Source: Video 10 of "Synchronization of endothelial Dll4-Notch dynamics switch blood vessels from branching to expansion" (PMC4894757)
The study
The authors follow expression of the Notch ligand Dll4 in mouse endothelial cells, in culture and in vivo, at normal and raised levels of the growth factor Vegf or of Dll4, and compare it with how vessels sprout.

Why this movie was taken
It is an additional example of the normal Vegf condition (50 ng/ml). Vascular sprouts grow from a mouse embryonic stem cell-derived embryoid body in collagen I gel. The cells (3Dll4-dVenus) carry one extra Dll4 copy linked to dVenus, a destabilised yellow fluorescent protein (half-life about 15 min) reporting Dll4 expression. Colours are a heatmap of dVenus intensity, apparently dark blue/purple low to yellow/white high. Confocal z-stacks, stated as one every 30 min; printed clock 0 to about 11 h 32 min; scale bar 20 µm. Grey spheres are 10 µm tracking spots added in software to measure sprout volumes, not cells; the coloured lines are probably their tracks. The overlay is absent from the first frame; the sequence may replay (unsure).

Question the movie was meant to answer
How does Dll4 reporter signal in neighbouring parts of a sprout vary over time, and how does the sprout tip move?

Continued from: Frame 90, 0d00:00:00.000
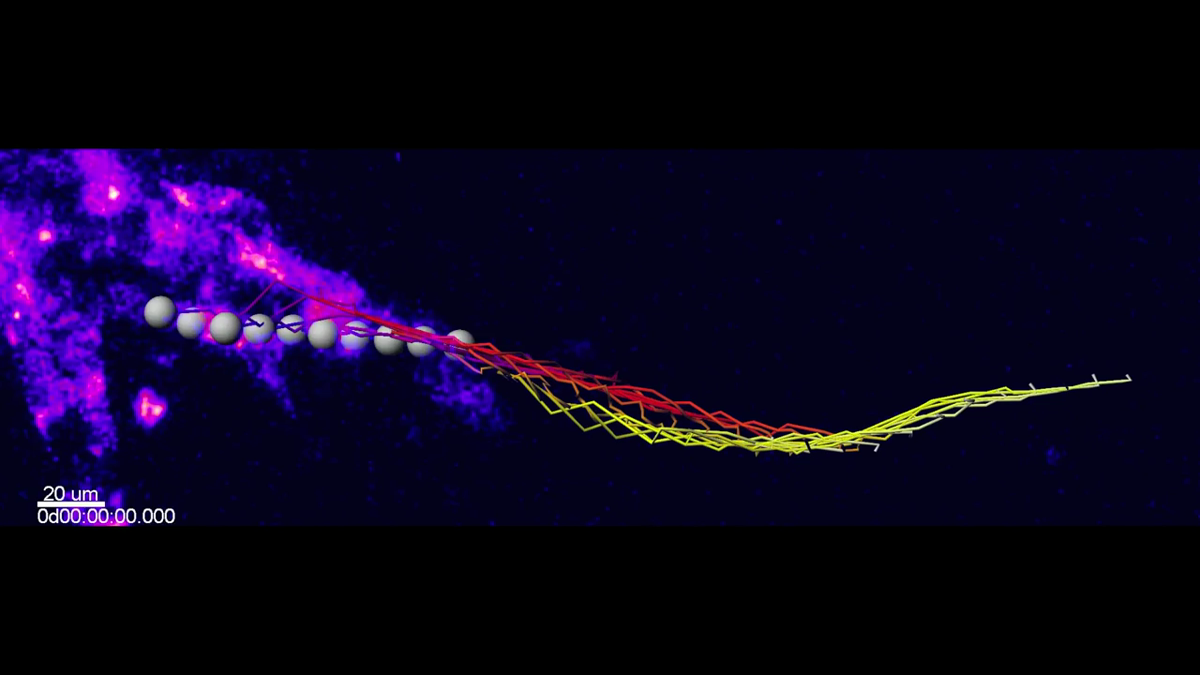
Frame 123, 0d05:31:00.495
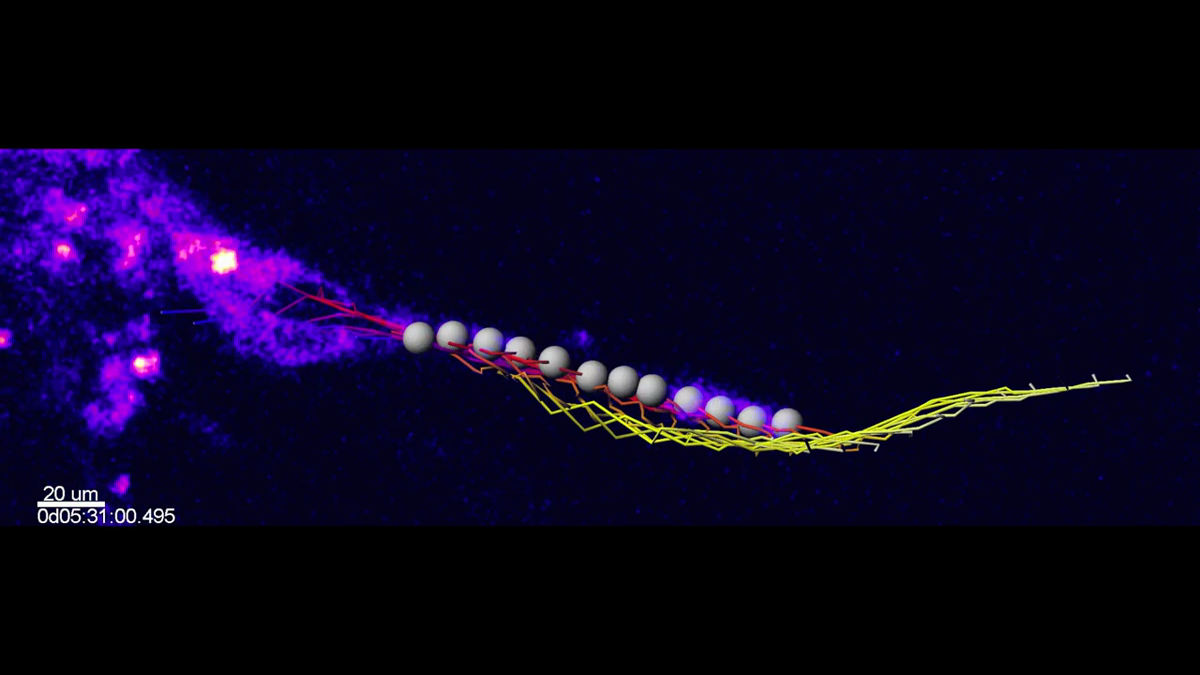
The replay shows the advance again, now with tracking: the sprout moves in steps rather than steadily. The tracked front gains about 45 µm in 2 h 30, scarcely moves for the next hour, surges about 35 µm by 4 h 30, then slows to about 15 µm/h. Spheres are added at the rear, from ten to twelve, always about 10 µm apart, so the tracked stretch grows from about 90 to 110 µm without any part of the sprout having to stretch. The spheres mark distances behind the tip, not a fixed set of cells.

The embryoid body loses Dll4 reporter in one part rather than everywhere. The arm lying beside the isolated round cell halves its signal between 2 h and 3 h 30 and keeps about a third by 5 h 31, while the opposite part of the body dips by 2 h 30 and then recovers, and several compact cells or clusters stay bright. Such regional loss fits Dll4 falling in some cells or cells moving away, and is not what uniform bleaching would give. A Dll4-positive strand bridges body and sprout from 30 min to 2 h 30, then fades, possibly cells joining the sprout, though nothing here traces them individually.

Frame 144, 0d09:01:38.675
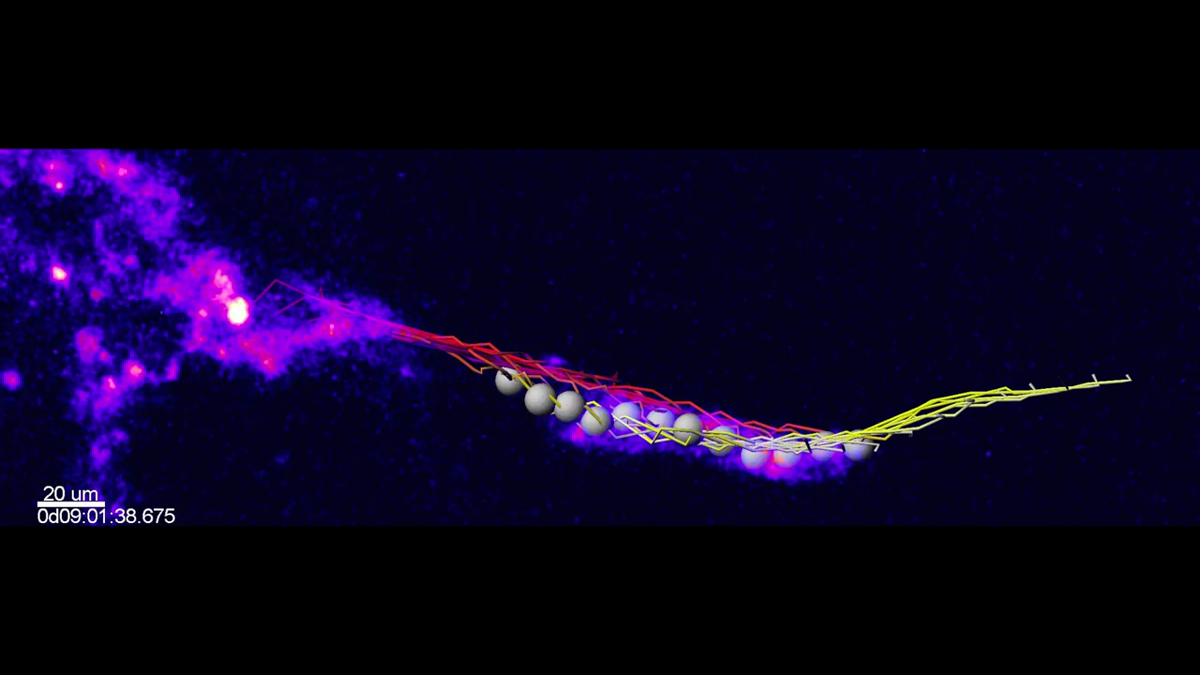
The sprout's rear catches up with a slowing front, probably because the base gives a Dll4-positive segment to the follower. The tracked front gains about 15 µm by 7 h but only about 7 µm in the next two hours. From 6 h 31 a reporter-positive segment is separated from the base; its rear moves about 25 µm by 7 h 31, then draws up with the follower by 8 h 31.

Between 7 h 31 and 8 h 31 the rear sphere moves only about 5 µm and ends beyond the reporter's rear edge, as expected of a marker set by distance from the tip, so it reports neither cells nor follower length. The spheres also come to lie 10-15 µm to the side of the earlier axis midway. A compact cell in the body and the small spot beside the follower both shift about 8 µm the same way, so movement of the whole gel or sample accounts for most of this and no new route for the followers need be assumed.

Dll4 reporter sharpens to a focus in the leader from 8 h 31. In the body, the bright round cell or cluster moves about 10 µm forward by 6 h 31 and back by 7 h 31 without dimming, whereas a lower bright cell fades, so Dll4 levels do not change in unison.

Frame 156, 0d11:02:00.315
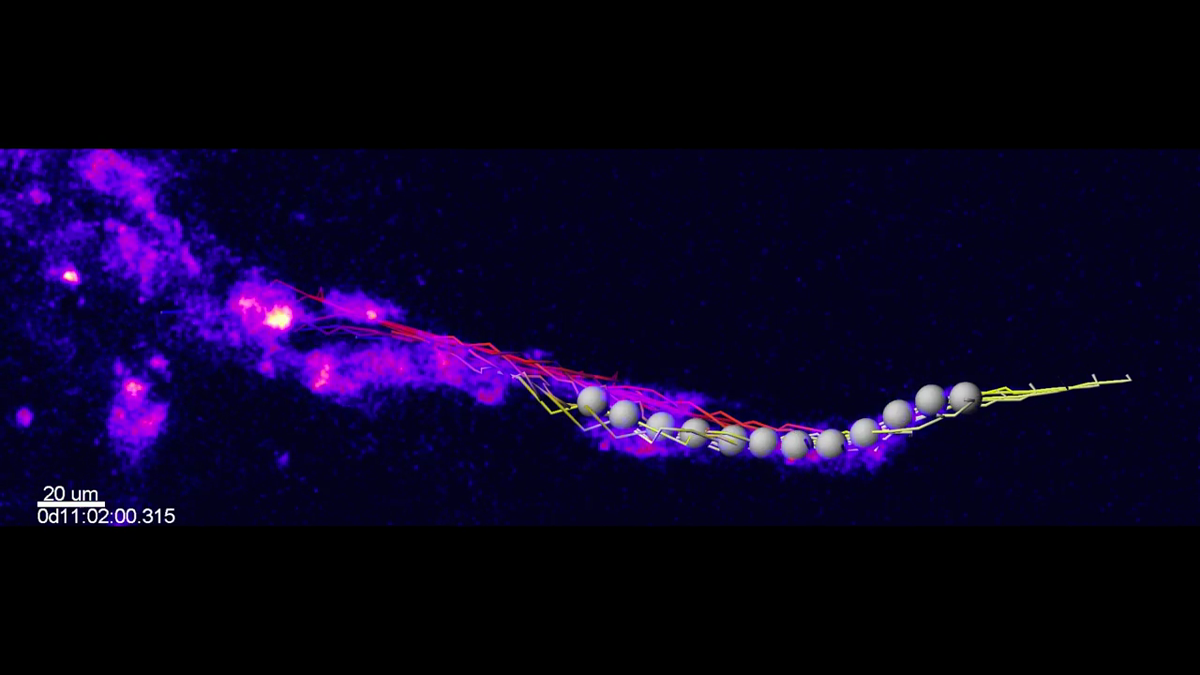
The sprout goes from near-stall to surge, and it advances from its front. The tracked front gains under 10 µm by 10 h, then almost 30 µm in the next hour as it bends along the faint strand seen earlier. The tracked rear moves in step over that hour because the spheres keep set distances behind the tip. The follower's own reporter-positive rear barely moves, so nothing here shows it contracting: protrusion ahead, lengthening the leader, accounts for the surge. The foremost spheres cover a thin, Dll4-low process, so this surge does not follow a Dll4 rise at the tip.

In the embryoid body, the reporter bridge from the sprout base to a lower cell group disappears by 9 h 31. That group changes shape every half hour and ends as a compact, isolated cluster, its trailing strand lost, which suggests a retracting branch or falling Dll4. The compact bright cell nearby barely moves or dims, so Dll4 still changes locally.

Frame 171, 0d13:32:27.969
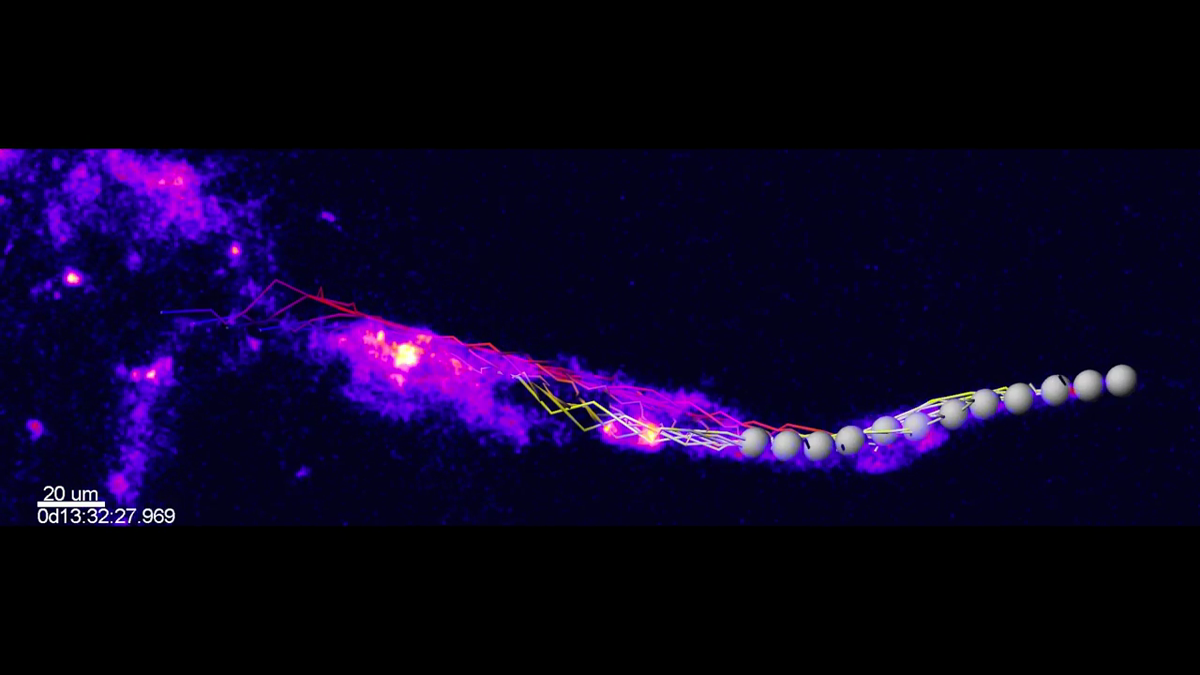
The sprout's base pulls away from the embryoid body, leaving a Dll4-poor neck. The base's bright round cell gains about 40 µm by 13 h, over half of it in the first half hour, then stops. Behind it, the diffuse reporter bridge narrows to a beaded strand by 12 h 32 and is mostly gone by 13 h 32, leaving one compact focus. The neck may have stretched thin, detached or lowered Dll4: thirty minutes is about two dVenus half-lives, so a living connection could become nearly invisible.

The tracked front and rear each gain about 47 µm, the front in uneven steps. But the follower's reporter-rich rear, which brightens sharply at 13 h 32, ends about 30 µm behind the last sphere, so the constant 110 µm length does not show the follower keeping pace.

The lower cell group near the body lengthens again into a strand, so its earlier compaction was not lasting retraction.

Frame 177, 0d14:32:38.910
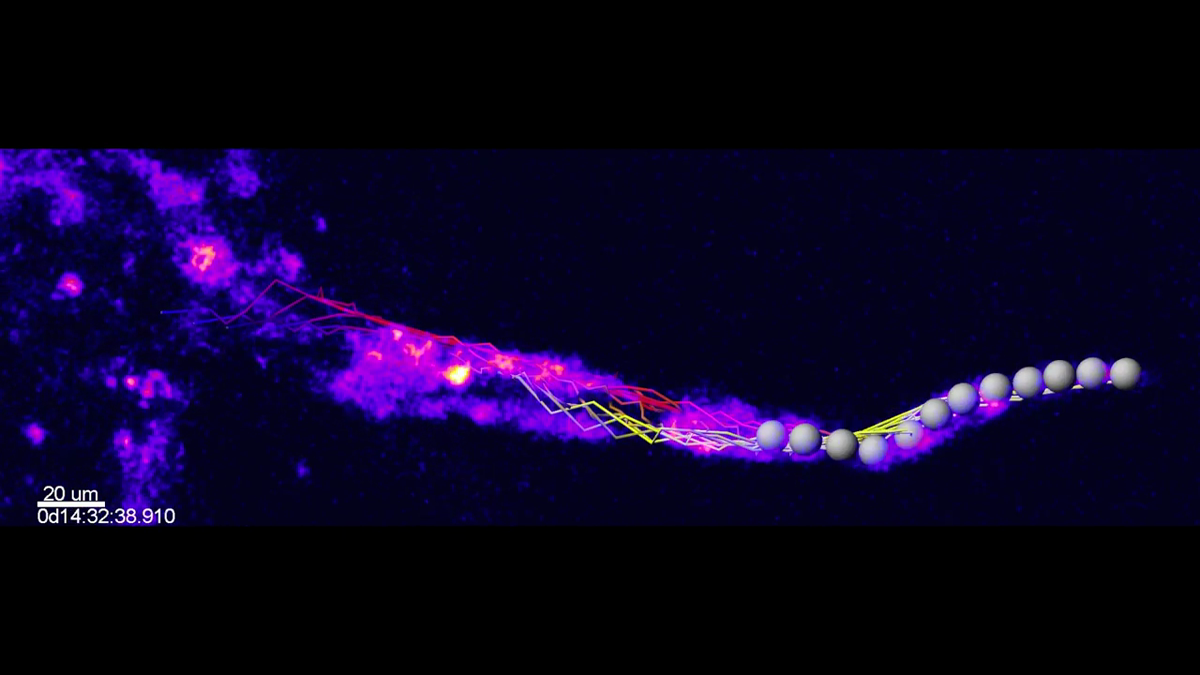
Advance now passes from the tip to the sprout's rear. The tracked front gains under 5 µm and stalls, while the base's bright round cell moves about 15 µm, mostly in the first half hour. The follower's reporter-rich rear also draws forward about 15 µm, probably by contraction, and the base's upper limb reaches it.

The follower's paired rear foci reduce to one by 14 h 02; that one stays as bright as before, then fades in the last half hour, while foci appear along the base's upper limb. Half an hour is about two dVenus half-lives, so stopping Dll4 production could erase a focus without cell loss. The rest of the follower does not dim, though, so reporter spreading within a cell whose rear flattens is an alternative. The changes fit Dll4 differing between neighbours, but not proven switching.

In the embryoid body, the rounded cell or cluster brightens into a ring and a faint reporter trail now runs toward the neck, possibly a new recruit. The lower strand breaks into dim foci, so its re-lengthening did not last; falling Dll4 or cell death could explain this.

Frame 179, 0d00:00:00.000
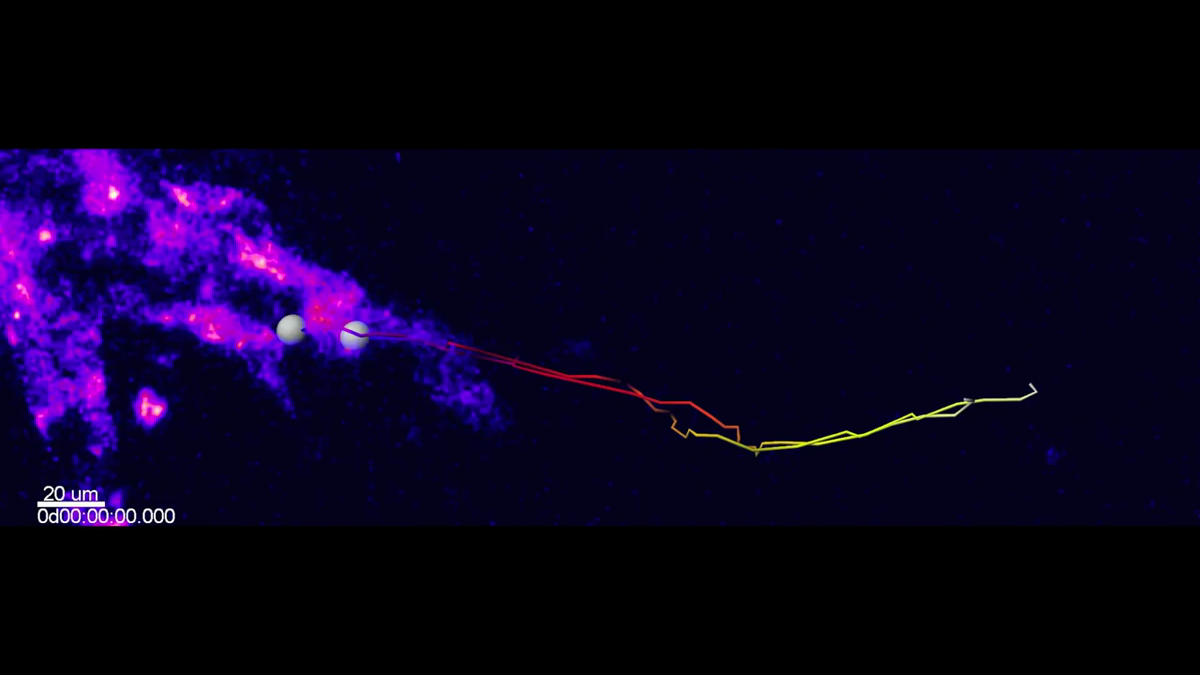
No new growth occurs: the sprout holds its final state, then the recording restarts at time zero with only two tracked positions, about 19 µm apart. One lies at the Dll4-rich thick part of the main sprout, the other between it and the end of the shorter branch, both well behind the dim front. Their plotted routes nevertheless run far along the later sprout, the longer about 200 µm, ending roughly 25-30 µm short of the final tip.

Both coincide with places in the earlier evenly spaced file, roughly 30 and 50 µm behind its first sphere. They are therefore probably set distances behind the tip, and their routes do not show that Dll4-rich rear cells came forward into the leading part or that the shorter branch merged. The routes separate by several micrometres midway, then rejoin and cross, with small backward jogs, which movements of the whole sprout or gel could also produce. Crossed lines do not show exchange of the lead; their order over time must.

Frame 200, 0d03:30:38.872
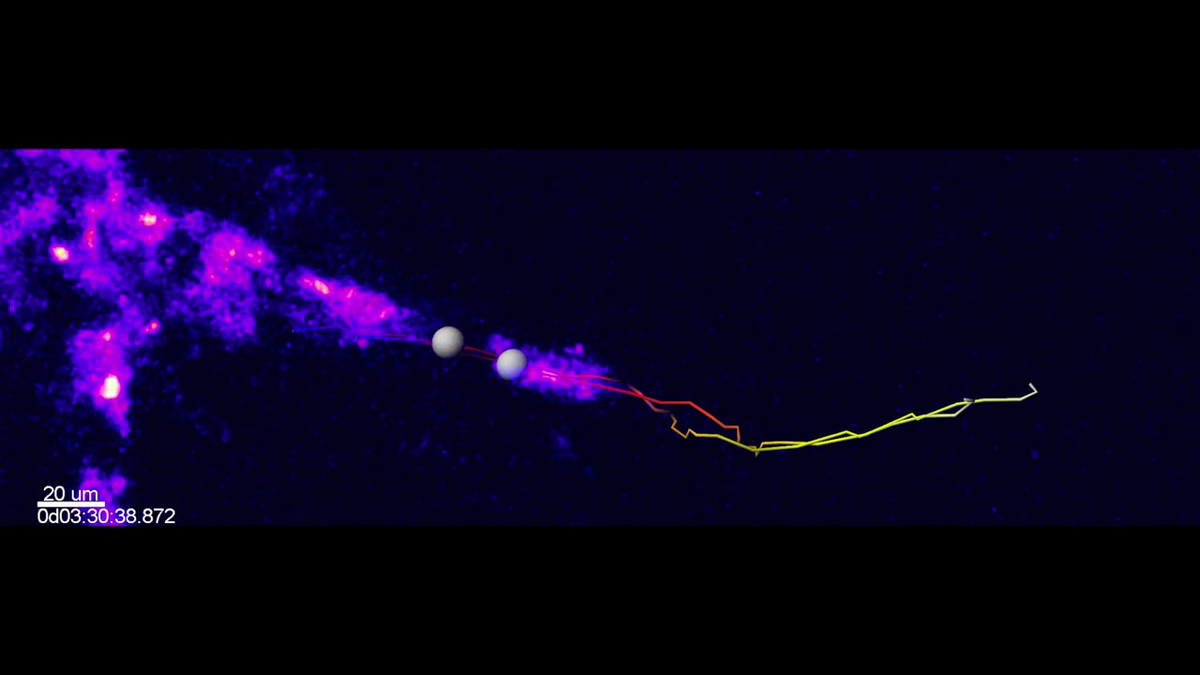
The two tracked positions advance together by about 47 µm and keep their order. The front one gains 13 µm in the first half hour, slows to about 4 µm by 1 h 30, resumes, then slips back slightly by 3 h 30. Their spacing stays near 19 µm even as the Dll4 reporter stretches at 2 h and has divided into follower and leader by 2 h 30, as expected of fixed positions behind the front rather than cells shifting relative to each other.

The shorter branch stays behind and dims while the rear sphere moves ahead, ending in the Dll4-poor gap, so the sphere carries no evidence on whether the branch merged.

In the embryoid body, a compact cell brightens from 1 h 30 to 2 h 30 as surrounding reporter falls, favouring local Dll4 differences over uniform bleaching. An isolated round cell shifts about 10 µm between 3 h and 3 h 30 and appears to join the lower group, though depth overlap could mimic contact.

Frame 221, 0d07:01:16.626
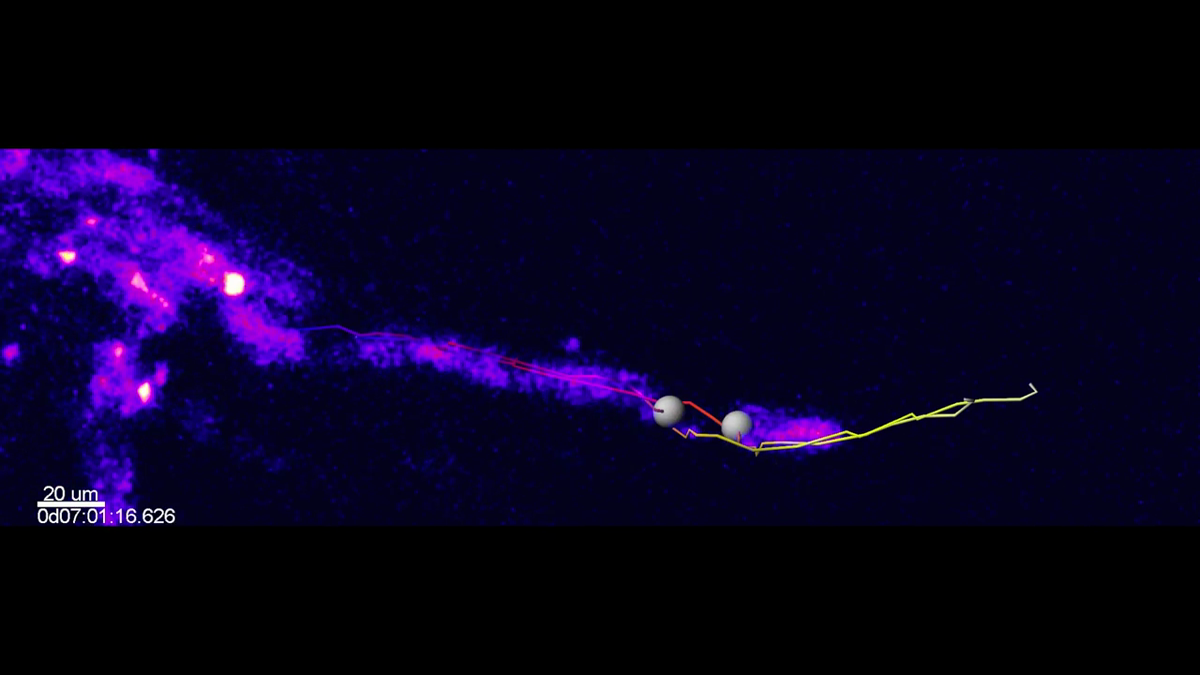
The sprout advances in one surge and then slows, while its rear cells restock the follower. Both tracked positions gain about 26 µm between 4 h and 4 h 30, then 6-9 µm per half hour, and only about 8 µm in the last hour. They keep their order, about 20 µm apart and with the front one 31-34 µm behind the tip, even as the leader stretches and compacts. The rear sphere passes from the leader's rear to the follower's front, so it follows a position, not a Dll4-defined segment or lead exchange.

At the base, the upper limb shortens or dims after 5 h while the lower extends forward. A Dll4-positive patch at the lower limb's front separates from it between 6 h and 6 h 31 and has joined the follower by 7 h, as the follower's front gains over 20 µm; probably follower cells are pulled or migrate along the opened path.

The round base cell brightens as nearby reporter falls, favouring local Dll4 differences. Its compactness lasts over two hours, making mitotic rounding alone less likely.

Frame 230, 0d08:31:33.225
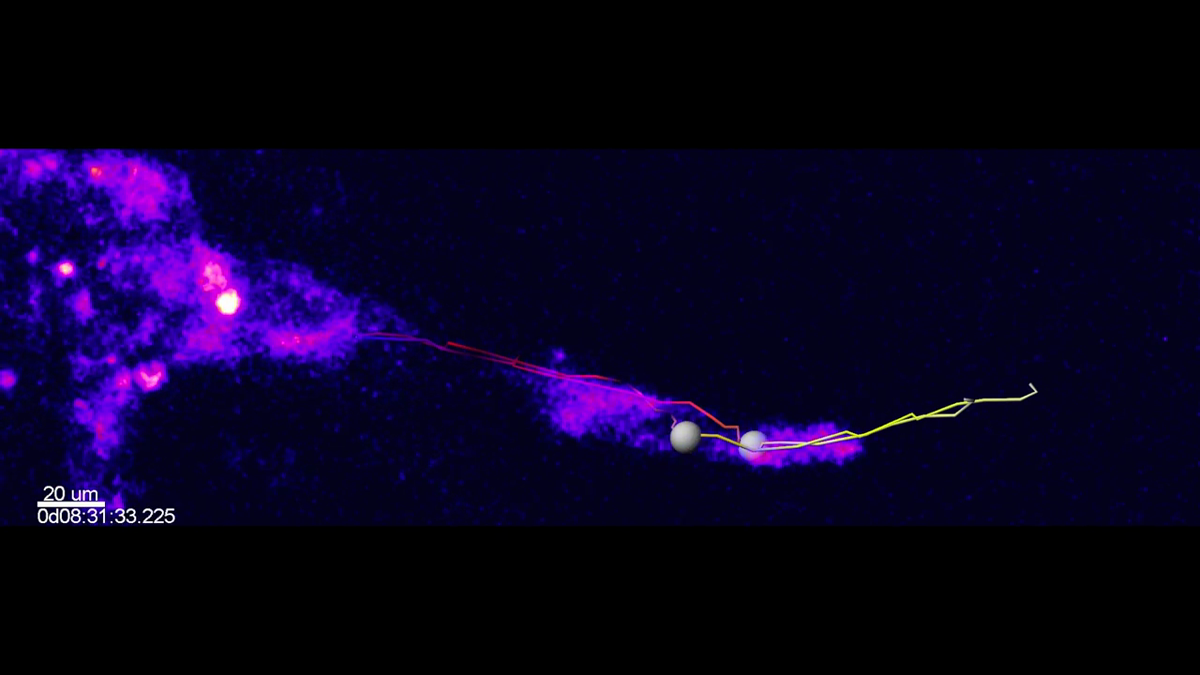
The front of the sprout pauses while its rear contracts. Both tracked positions barely advance until 8 h, then gain about 5 µm together, still about 20 µm apart. Meanwhile the follower's Dll4-positive rear moves about 55 µm at a fairly steady pace, probably through actomyosin-driven shortening. The two positions miss this, so a stalled tip does not mean an inactive sprout.

The positions also shift 6-7 µm sideways, but the round base cell and the small spot beside the follower shift about 3-5 µm the same way. Gel or sample drift therefore explains much of this.

In the embryoid body, a bright triangular patch and its beaded trail vanish by 7 h 31, and the lower bright cell dims into an irregular ring, while the round base cell stays bright. This fits local Dll4 changes, although dying cells could look similar.

